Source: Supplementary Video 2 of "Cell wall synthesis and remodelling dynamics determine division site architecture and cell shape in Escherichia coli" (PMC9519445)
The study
The authors combine cryo-electron tomography and live fluorescence microscopy to examine how the cell envelope is built and remodelled at the division site, comparing wild type with mutants affecting septal peptidoglycan (cell wall) synthesis or processing.

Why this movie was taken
It follows the two membranes in living, dividing cells. ZipA-sfGFP (green) marks the inner membrane; ZipA is an inner-membrane-anchored protein that binds the Z-ring. Pal-mCherry (magenta), an outer-membrane lipoprotein, marks the outer membrane. Strains, labelled top left: wt; ftsN-∆SPOR (FtsN without its SPOR domain, which binds processed septal wall); ∆envC (no EnvC, an amidase activator); ftsL* (an FtsL variant described earlier as hyperactivating septal wall synthesis). Three series per strain are shown; the yellow number appears to be the series number. Left: phase contrast merged with both colours. Right: green alone (top), magenta alone (bottom). Fluorescence is deconvolved. Cells are on agarose in M9 medium at 30 °C, one frame per 2.5 min; the printed clock belongs to each series, so it should restart. Scale bar 2 µm.

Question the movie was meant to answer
How do the inner and outer membrane markers behave over time at the division site, and does this differ between strains?

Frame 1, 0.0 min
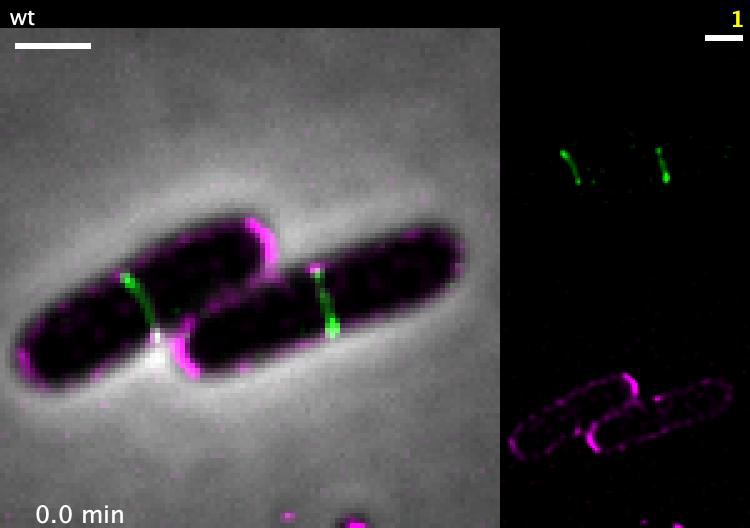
Each *E. coli* cell is preparing to divide by building a cross-wall through a three-layered envelope. FtsZ filaments form a ring under the inner membrane, tethered by ZipA and FtsA, and the divisome they organise makes septal peptidoglycan through FtsWI, which FtsN helps activate. Amidases, switched on by activators such as EnvC, split that wall so the daughters can separate. The outer membrane must follow inward, helped by the Tol–Pal system, in which Pal grips peptidoglycan. Comparing ZipA with Pal therefore asks whether the two membranes constrict together or one lags, and whether altered wall synthesis or processing changes that.

Both wild-type cells here have already assembled a division ring: ZipA forms a single band across the full cell width near midcell, brightest at its ends, as expected for a ring seen side-on. Neither cell is clearly pinched, so constriction has barely begun, if at all. Pal outlines the outer membrane faintly, with only small spots at the ring edges, perhaps its first recruitment. Its strongest signal caps the two neighbouring poles where the cells overlap. These are probably sisters that have slid alongside each other, with Pal left at the new poles by their last division.

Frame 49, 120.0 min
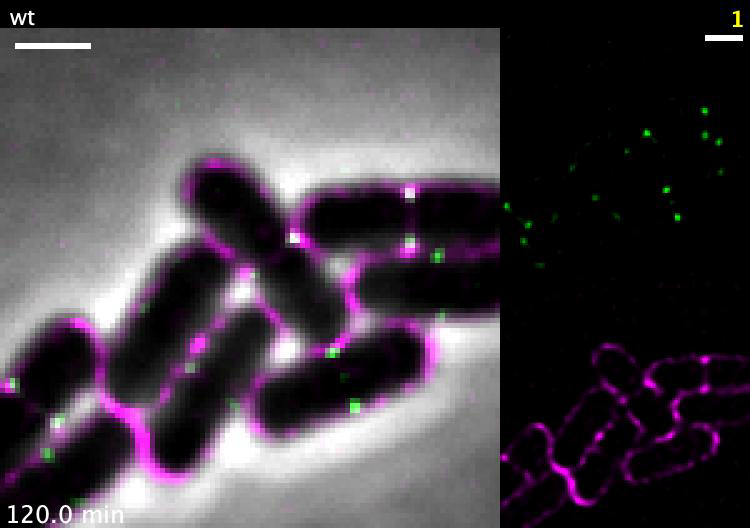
Wild-type cells have completed two rounds of division, and most descendants have already built rings for a third. In each round ZipA's ring narrows and brightens as the inner membrane constricts. Pal gathers at the ring's outer edges at the same time, so the outer membrane appears to follow closely, at this resolution, rather than wait for inner-membrane closure.

The first rings are narrowing at 20 min. By 40 min ZipA has left those septa, Pal spans them as continuous bands, and ZipA is already reappearing at the daughters' midcells. The second rings narrow around 80 min and are gone by 100 min, giving a cycle of roughly an hour. ZipA is therefore reused quickly, probably because the Z-ring disassembles and FtsZ repolymerises at midcell.

Pal lingers at the new poles and fades from the original caps, supporting the earlier guess that these marked the previous division. Sisters stay end to end for a while, then some swing apart by 100 min, probably pushed by growth once their shared wall is split.

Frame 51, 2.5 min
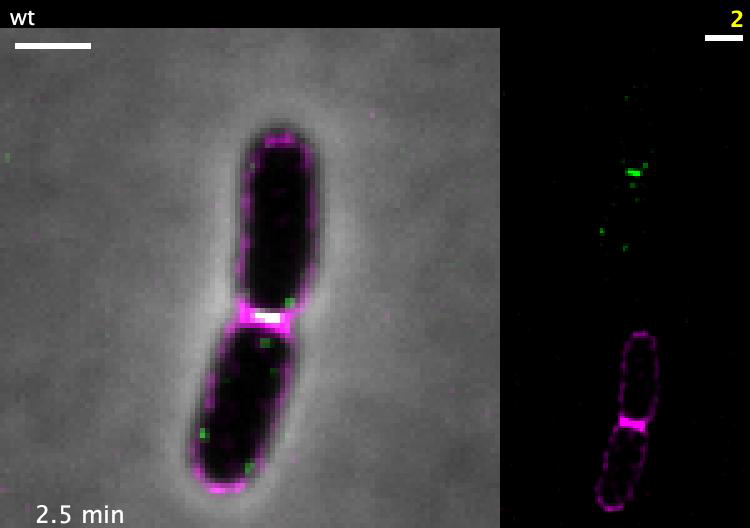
The movie now turns to a different wild-type cell, caught late in constriction, so the change from the crowded colony is not a response by those cells. Its ZipA ring has drawn in to a short, intense bar about half as wide as the Pal band around it, and the cell body is clearly pinched. This fits a compact Z-ring leading the inner membrane toward closure while septal wall is made behind it.

Pal is strongly concentrated at this site and sparse along the sides and old poles. Other work shows that Tol proteins draw mobile Pal to the septum, where it binds peptidoglycan and holds the outer membrane to the wall. Pal reaches beyond both ends of the ZipA bar, so the inner membrane may be somewhat ahead, or Pal may also coat the sloping shoulders of the new poles. Because the septum is seen side-on, a continuous Pal band does not prove that the outer membrane has closed. The faint ZipA spots elsewhere form no new ring.

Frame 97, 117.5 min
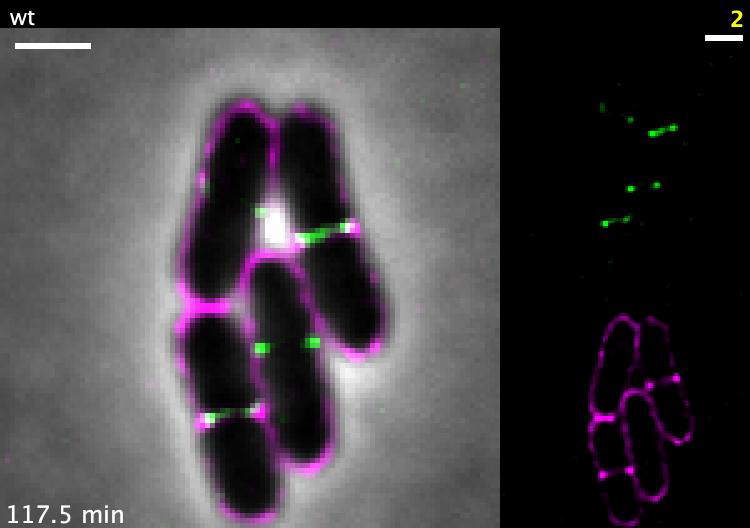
The wild-type cell finishes dividing, and its daughters complete another round and begin preparing the next. ZipA has already left the first septum by 7.5 min and reappears at midcell in one sister by 12.5 min, in the other by about 17.5 min, while the sisters slide side by side with Pal on their new poles. Their rings then narrow, and closure is staggered: the upper septum loses ZipA by 67.5 min and the lower about 10 min later. This gives a cycle of 60–70 min, with ZipA reused almost at once.

The order of recruitment is clearer here. ZipA spans midcell at 17.5–22.5 min without obvious Pal enrichment, and Pal joins the ring edges only at about 32.5 min in one sister and 37.5 min in the other, roughly 35–40 min before each loses its ring. Pal therefore probably responds to the start of constriction rather than to Z-ring assembly.

The four granddaughters are less synchronous. At 117.5 min two have Pal at their ring edges, one has ZipA alone, and one has only faint ZipA spots, perhaps an early or out-of-focus ring. One pair remains end to end behind a Pal band, probably two touching new poles rather than a stalled septum, since ZipA left long ago.

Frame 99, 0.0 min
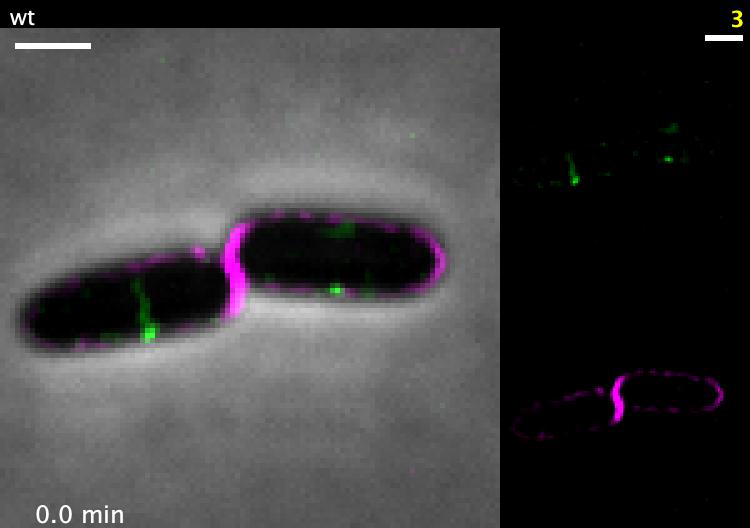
A third wild-type series begins here, with two cells, probably sisters, that have just divided and are already assembling the machinery for their next division. ZipA is absent from the junction between them, so the inner membranes have most likely separated and their divisome has dispersed. It has regrouped near each cell's middle: one sister has a band across its width, brighter at one edge, while the other has a bright spot on one side and a faint patch opposite, probably a ring that is still incomplete or slightly tilted out of focus.

Pal is still packed at the junction but not enriched at either ZipA site, and neither midcell is pinched. This supports the earlier idea that Pal arrives after Z-ring assembly. The junction is bent and the sisters are offset, as expected for two new poles pressed together and starting to slip. One outer pole holds more Pal than the other, perhaps because it formed more recently.

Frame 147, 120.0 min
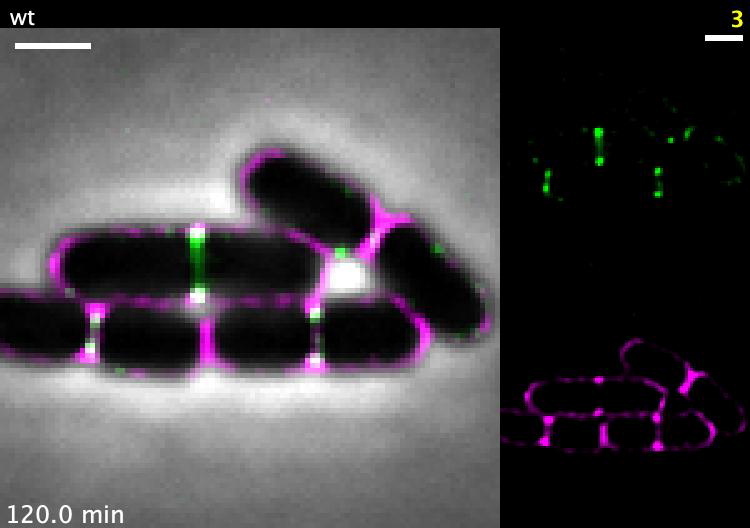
Both wild-type sisters complete a division, and their four daughters reach staggered stages of the next. The patchy ring becomes a full ZipA band by 20 min, supporting the earlier reading that it was still assembling. Pal begins to mark the ring edges then and marks them clearly by 40 min, as the rings narrow. By 60 min ZipA has left both septa, Pal spans them, and ZipA is reduced to faint scattered spots, probably because the old divisome has dispersed and new rings are just nucleating.

ZipA marks all four midcells by 80 min, mostly without Pal. The exception already has some Pal at its ring edge, and it alone has divided by 120 min. Its sister, though long, still has a nearly full-width ring, so a shared birth time does not fix when constriction finishes. In the three unfinished cells Pal remains mainly as paired spots outside or overlapping the ZipA ends, consistent with an outer membrane following closely. The lower first-round pair stays end to end, perhaps held by its crowded neighbours.

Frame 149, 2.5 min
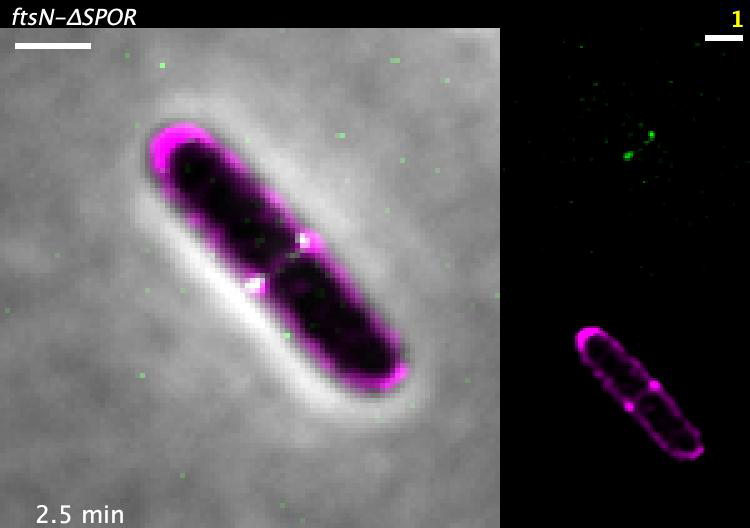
The series switches to an *ftsN-∆SPOR* cell, which has built a correctly centred division ring and probably begun to constrict. ZipA forms two spots at opposite edges of midcell with only faint signal between them, a ring seen side-on. Pal is already concentrated at both edges and traces a faint line between them, and the envelope is slightly notched. Losing the SPOR domain therefore has not prevented ring placement or Pal recruitment in this cell.

The deletion should affect a later step. From other work, amidases strip septal glycan of its side peptides, SPOR binds those bare strands, and this concentrates FtsN where it activates FtsWI. Without this feedback FtsN is recruited less well, so septal synthesis may be slower or less focused. One early frame cannot show that; how fast the ring narrows, and how closely Pal follows, will test it.

One pole carries far more Pal, probably the newer one, as in wild type.

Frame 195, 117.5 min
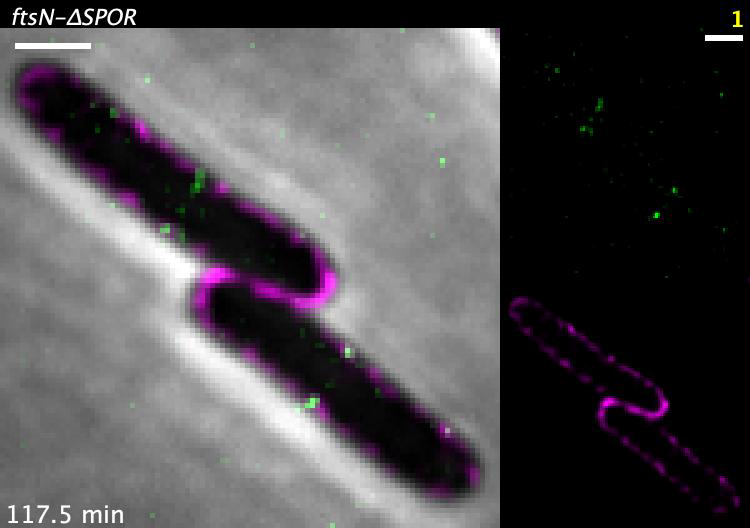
The *ftsN-∆SPOR* cell completes division, but slowly. Its ring stays almost full width with Pal at both edges through 42.5 min, then draws in to a bright ZipA bar by 62.5 min and a shorter one by 82.5 min; ZipA leaves the septum only by 97.5 min. Pal-marked wild-type rings finished in about 40 min or less, whereas this one needed over 80. The cell keeps elongating, so general growth arrest is not the cause. This fits weaker FtsN feedback on FtsWI, though one cell cannot prove it.

Pal follows the narrowing ring as an hourglass along the sloping new poles, with no obvious delay of the outer membrane. Its old polar cap fades meanwhile, probably through dilution and movement to the septum. By 117.5 min the sisters have slid past each other, so the wall between them has been split despite the missing SPOR domain. Each is about as long as the starting cell and carries paired ZipA spots near midcell without clear Pal enrichment, so the recruitment order is preserved.

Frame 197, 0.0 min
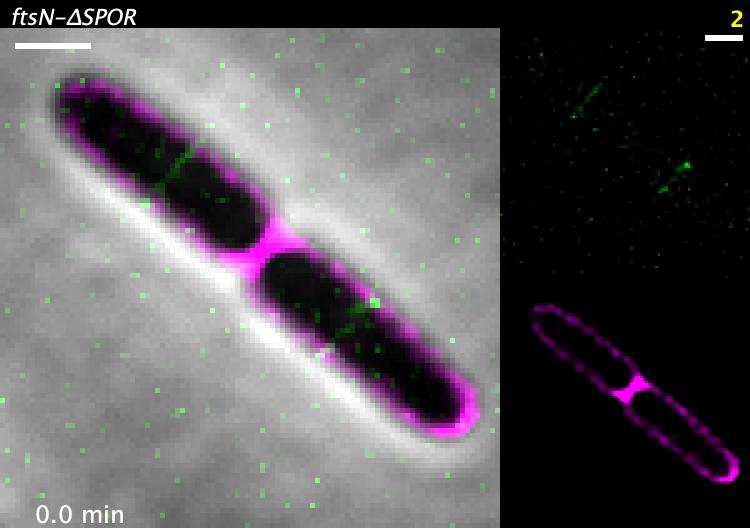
A second *ftsN-∆SPOR* series begins here with two cells, probably sisters, that have finished inner-membrane division and are already set up for the next one. ZipA is absent from their junction, and each cytoplasm ends in a rounded pole, so the old divisome has dispersed. A faint ZipA band now spans each cell near its middle, brighter at one edge in one sister. Losing the SPOR domain therefore spares Z-ring reassembly and placement, as in the first series.

Pal is packed into the junction as an hourglass lining both new poles and meeting at a narrow waist. These may be two separate outer membranes pressed together, or a last outer-membrane bridge; this view cannot tell. Wild-type sisters looked similar, so it is not by itself a mutant defect. Neither midcell is pinched, and only one ring edge has a possible Pal spot, consistent with Pal arriving after ZipA. Timing the coming constrictions will test whether the slow division of the first mutant cell was typical.

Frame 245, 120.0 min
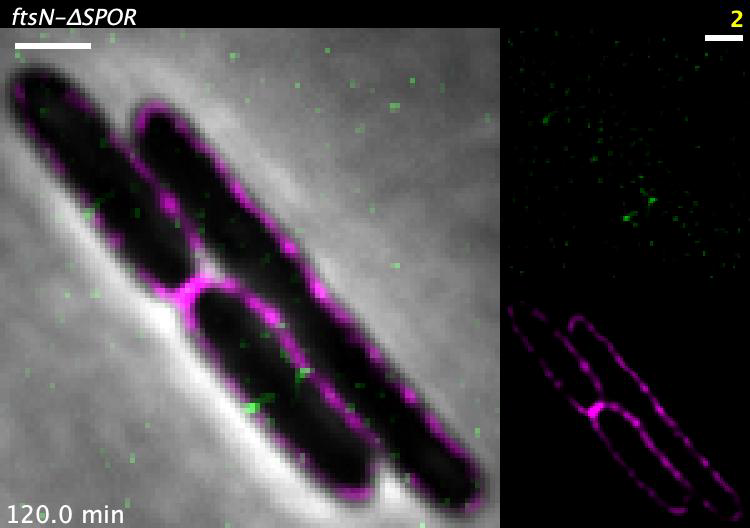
The two *ftsN-∆SPOR* sisters part ways: one divides slowly, while the other starts constricting, gives up and reopens. Both have Pal at their ring edges by 20 min, yet their rings stay wide through 60 min. In the cell that succeeds, ZipA draws into a bright bar by about 90 min and leaves between 110 and 120 min, so constriction takes roughly 100 min, even slower than in the first mutant cell. Its daughters are already regrouping ZipA near midcell, clearest in one.

In its sister, ZipA fades after 60 min and is lost by 75–80 min, while two separate Pal spots still flank an open notch. The notch then relaxes, cytoplasm as dense as elsewhere refills the site by about 90 min, and Pal thins to scattered spots. By 120 min one undivided cell nearly twice its starting length remains (about 7.5 to 13.7 µm), with no clear new ring. Losing ZipA therefore does not by itself prove closure.

Weak FtsN retention probably let septal synthesis stall and the divisome disperse, after which continued elongation could have remodelled the shallow septum into side wall. Both membranes apparently retreat together.

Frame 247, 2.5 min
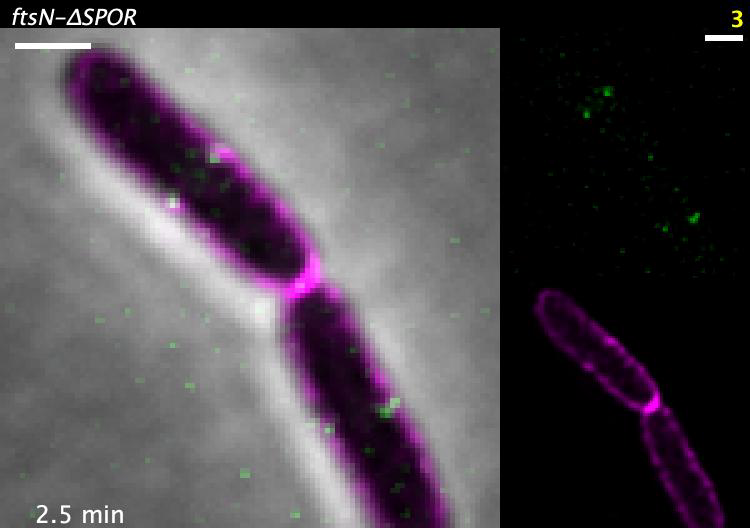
A third *ftsN-∆SPOR* series begins here, so the stalled cell has not recovered; these are different cells. Two apparent sisters have finished inner-membrane division and reassembled ZipA for the next round. Their junction lacks ZipA, and each cytoplasm ends in a rounded new pole. Each cell carries a pair of ZipA spots on opposite edges, a ring seen side-on. The ring is centred in the fully visible sister; the other cell runs out of view, so its centring cannot be judged. Ring assembly again seems not to need the SPOR domain.

Pal is densest at the bent junction, where the new poles remain pressed together or still joined. It also forms small spots at the ring edges of the fully visible sister, with little enrichment in the other, so the first is probably slightly further along. Neither midcell is clearly pinched. In the last series, early Pal recruitment led to either slow division or abandonment, so it does not commit a ring to finishing.

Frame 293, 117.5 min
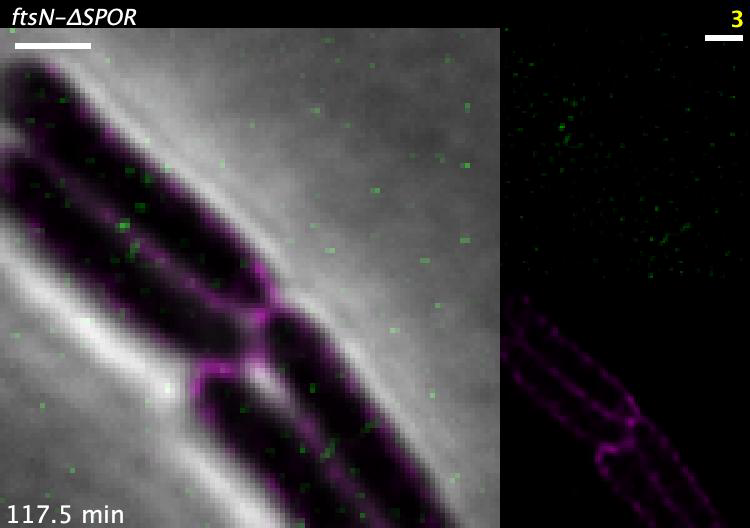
Both *ftsN-∆SPOR* sisters complete division, so the abandoned septum in the last series is not the fate of every mutant ring. By 22.5 min both have Pal at their ring edges, and their own new poles have parted and begun to slide past each other. The sister with earlier Pal closes first: its ZipA ring narrows by 37.5 min, forms a compact bar at 47.5–57.5 min and has almost gone by 67.5 min. The other still holds a short ZipA bar at 77.5 min and loses it by about 92.5 min.

Counted from clear Pal enrichment, closure takes roughly 60–80 min, faster than in the earlier mutant cells but still slower than the 35–40 min seen in wild type. FtsN lacking SPOR probably still activates FtsWI, only less reliably, which would explain the variable timing. Pal tracks both rings as an hourglass, with no obvious outer-membrane lag.

By 117.5 min one daughter pair has visibly separated. Sparse ZipA spots may be new rings nucleating, but both markers have dimmed greatly, so bleaching or focus loss could hide real rings.

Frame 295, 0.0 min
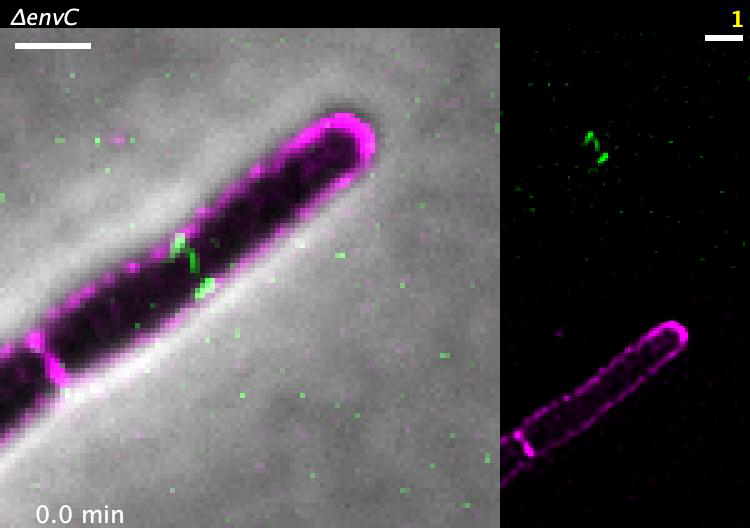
The series switches to a *ΔenvC* cell, which has placed its next division ring near midcell while still attached end to end to a neighbour, probably its sister. ZipA spans the full width, brightest at both edges, with an offset segment between them, so the ring may be tilted or still compacting. Pal shows little enrichment there and any notch is slight, so constriction has barely begun. Losing EnvC has therefore not blocked ring assembly here.

The older junction has no ZipA, so the inner membranes have probably already closed. Pal crosses it as a band with dense edges and a thinner middle, between blunt cell ends. From other work, FtsEX-controlled EnvC activates AmiA and AmiB; without it, septal wall is split poorly and cells tend to chain. The outer membrane may be held up by uncut wall, but the Pal band could equally be two touching poles. Whether the pair stays joined will be informative.

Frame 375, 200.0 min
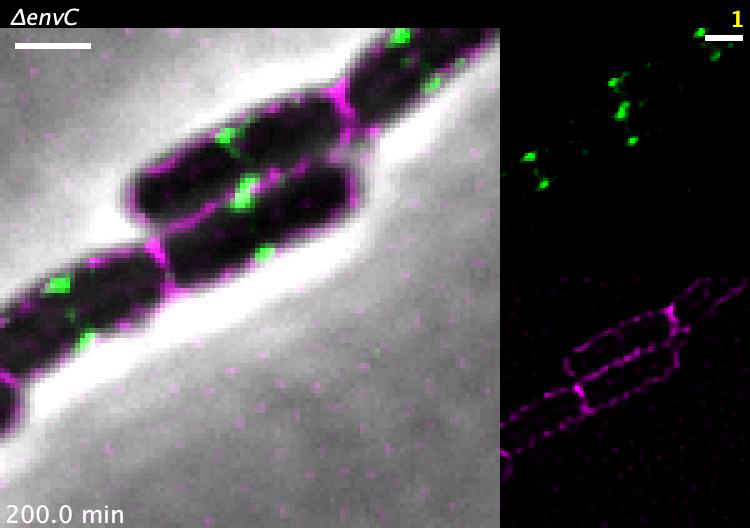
The *ΔenvC* cells appear to close the inner membrane well before the outer membrane moves in. ZipA condenses at the first septum at 5–10 min, has left by 15 min and marks the future daughter midcells by 20 min, yet Pal there is no stronger than along the sides and the envelope only shallowly notched. Pal meets across a deepening waist as a faint line from about 45 min, is still two wedges with a thin middle at 60–65 min, and forms a solid band only by 75–80 min, about an hour after ZipA left. The sisters are offset by 110 min and have slid apart by 135 min. The second septa repeat this: ZipA is gone by 100 min, Pal wedges persist at 135 min, and Pal bands at 200 min still join blunt daughters.

FtsWI probably completes a septal wall that AmiA and AmiB, poorly activated without EnvC, cut slowly, holding back the outer membrane. AmiC, which NlpD activates separately (PMC5533458), could explain why separation is delayed rather than abolished.

Third-round ZipA rings stay wide from 135 to 200 min while ZipA keeps accumulating in them. Elongation has also slowed, so this delay may reflect poorer growth rather than the mutation alone.

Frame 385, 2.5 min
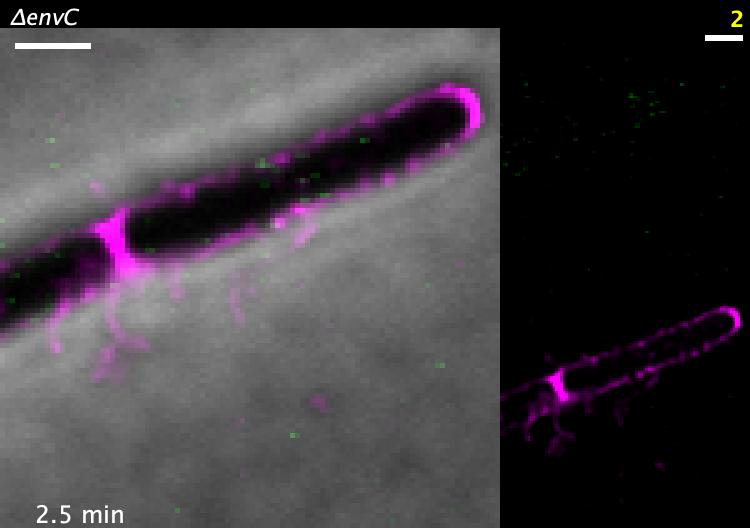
The first *ΔenvC* chain made no further visible progress by 220 min: its ZipA rings stayed wide and Pal still spanned its older junctions. This fits the slowed growth noted earlier. The new series shows different *ΔenvC* cells, again joined end to end after their divisome has left. Pal fills an hourglass at the junction, between blunt cytoplasms and without ZipA. The inner membranes have therefore probably closed, but one frame cannot say whether the outer membranes are still joined.

The fully visible cell is about 10 µm long, yet has no clear ring. A few faint ZipA specks cluster near its middle, perhaps a nascent ring, although weak signal or focus could hide a real one.

Thin, partly branched Pal-positive threads reach outward from the junction and cell side, without phase-dense cytoplasm. They are probably outer-membrane tubes, perhaps excess membrane shed where its attachment to the wall is poor, but membrane debris is possible.

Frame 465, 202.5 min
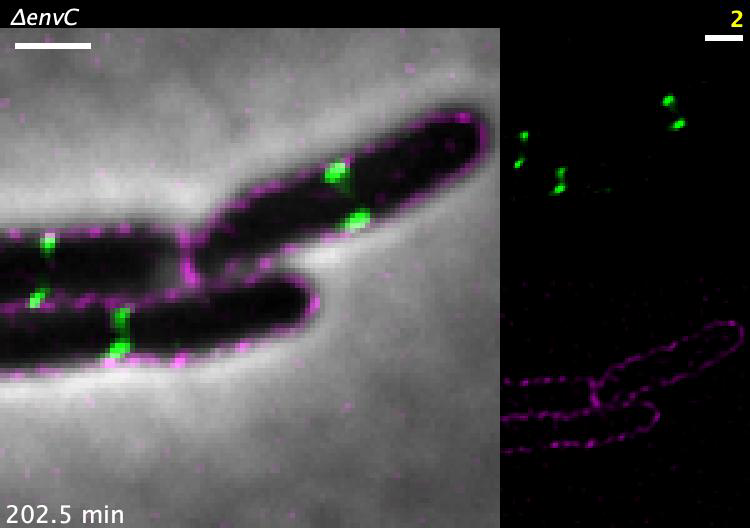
The *ΔenvC* cell divides its cytoplasm at the site of the faint ZipA specks, so they were a ring still assembling. ZipA condenses there into a bright band at 12.5–17.5 min and has left by 22.5 min. Pal then forms one spot, and two separate spots at 27.5–32.5 min, before crossing the septum as a band at about 37.5–42.5 min. The outer-membrane marker thus fills in about 20 min after the inner-membrane marker leaves, the same order as in the first series but a shorter gap.

The older junction yields first: the cells are offset by about 85 min and side by side by 122.5–132.5 min. The newer pair bends but stays in contact at 202.5 min behind a thin Pal band, consistent with slow wall splitting. Swollen Pal clumps at its edge disappear by 157.5 min, perhaps dispersed or shed excess outer membrane. The threads move away from the cells and had mostly gone by 32.5 min.

New ZipA rings, faint at 102.5 min, brighten but remain wide at 202.5 min with little Pal. Elongation also slows, so growth conditions may contribute, as in the first series.

